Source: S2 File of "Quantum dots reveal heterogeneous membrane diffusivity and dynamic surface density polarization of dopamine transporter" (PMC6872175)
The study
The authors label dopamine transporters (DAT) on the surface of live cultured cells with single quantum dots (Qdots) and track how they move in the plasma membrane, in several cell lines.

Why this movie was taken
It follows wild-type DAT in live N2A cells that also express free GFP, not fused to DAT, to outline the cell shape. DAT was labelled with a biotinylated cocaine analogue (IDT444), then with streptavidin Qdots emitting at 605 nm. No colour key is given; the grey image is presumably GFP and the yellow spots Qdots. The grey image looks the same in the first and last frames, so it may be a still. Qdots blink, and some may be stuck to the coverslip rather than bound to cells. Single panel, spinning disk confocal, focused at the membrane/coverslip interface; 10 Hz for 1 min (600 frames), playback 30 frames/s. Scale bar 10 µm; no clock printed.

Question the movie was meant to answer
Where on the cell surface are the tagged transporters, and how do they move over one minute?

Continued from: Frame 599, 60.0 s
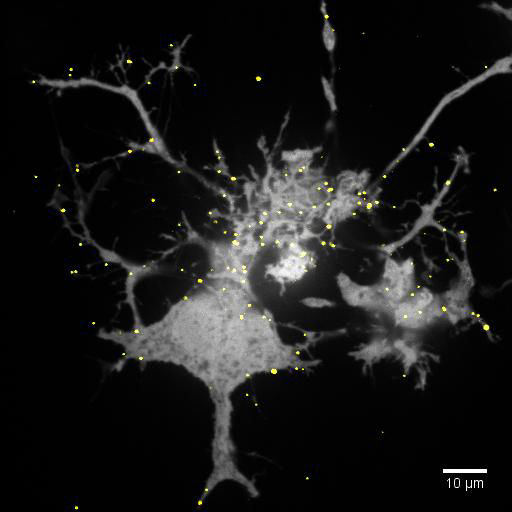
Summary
DAT uses the sodium gradient, with chloride, to return dopamine to the cell. Here IDT444 tethers Qdots to surface DAT and probably holds it outward-facing, so the movie follows inhibited transporters rather than freely cycling ones. At 0.0 s tagged DAT crowds the lacy, folded region and dots neurites, filopodia and margins, with few Qdots over the flat cell body; this pattern persists at 60.0 s. Mobile and held transporters sit side by side. On thin processes, moves of about 1 µm alternate with pauses and often reverse, as on the left fine branch (9.4, 34.3 and 43.5 s) and in the outer fork (3.2–12.2 s). One transporter travels about 4.5 µm along a filopodium to its tip by 19.1 s, with a back-step on the way. At the cell body's right shoulder, transporters travel about 2 µm by 17.5 s and again in a 1.3 s burst before 29.3 s, while a nearby one holds throughout. Hindered diffusion with temporary trapping probably explains most of this. Qdots often vanish and return at the same site (34.3–38.9 s), so blinking, not delivery or endocytosis, best explains most losses and appearances.

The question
The movie answers partly. Tagged transporters favour the folded region, thin processes and cell edges, as the frames at 0.0, 26.1 and 60.0 s all show. Per area of cell outline, Qdots are roughly seven times denser in the lacy region, and four times denser on thin processes, than over the body's interior. The coverslip focus and poor Qdot access beneath the body could exaggerate this; in the companion movie of HEK-293 cells, tagged DAT also marks the rim and leaves broad central areas nearly empty. Most transporters stay within a micrometre or so over several seconds, spreading more slowly with time than free diffusion would; some wander 2–3 µm or more, and no common direction or net redistribution appears. The intervals ending at 17.5 and 29.3 s show mobility most clearly, because a held neighbour excludes whole-sheet movement. The movie cannot firmly separate diffusion from directed motion, or trapped DAT from Qdots stuck to glass: the stillest Qdot on the left fine branch jitters no more than those on bare glass. Blinking and crowding break tracks, and the unchanging GFP image hides any movement of processes.

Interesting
Tagged DAT crowds the lacy region. DAT may favour curved membrane, or folds may simply pack more membrane into each area. The pattern is clear, the cause uncertain. Normalising Qdot counts to a membrane dye in three dimensions, alongside a tagged control protein, would separate these.

A mobile and a held transporter lie close together at the cell body's shoulder (17.5 and 29.3 s). Local trapping, perhaps by cytoskeleton or partner proteins, could hold one; glass adhesion could too. I am confident of the contrast, not the cause. Tracking on the upper membrane, with and without mild actin disruption, would test it.

One transporter works its way along a dim filopodium to join another near the tip (2–19.1 s), and the two then repeatedly meet and part there (26.1–60.0 s). In other cells DAT accumulates in filopodia, and this requires the outward-facing shape that cocaine stabilises (PMC5511133), so the label itself might favour it. Confinement in a small tip explains the encounters most simply; transient DAT association is possible, but I consider it less likely. Two-colour Qdots with a live membrane dye would test whether encounters outlast chance overlap, and a label that does not lock DAT outward-facing would test the tip preference.

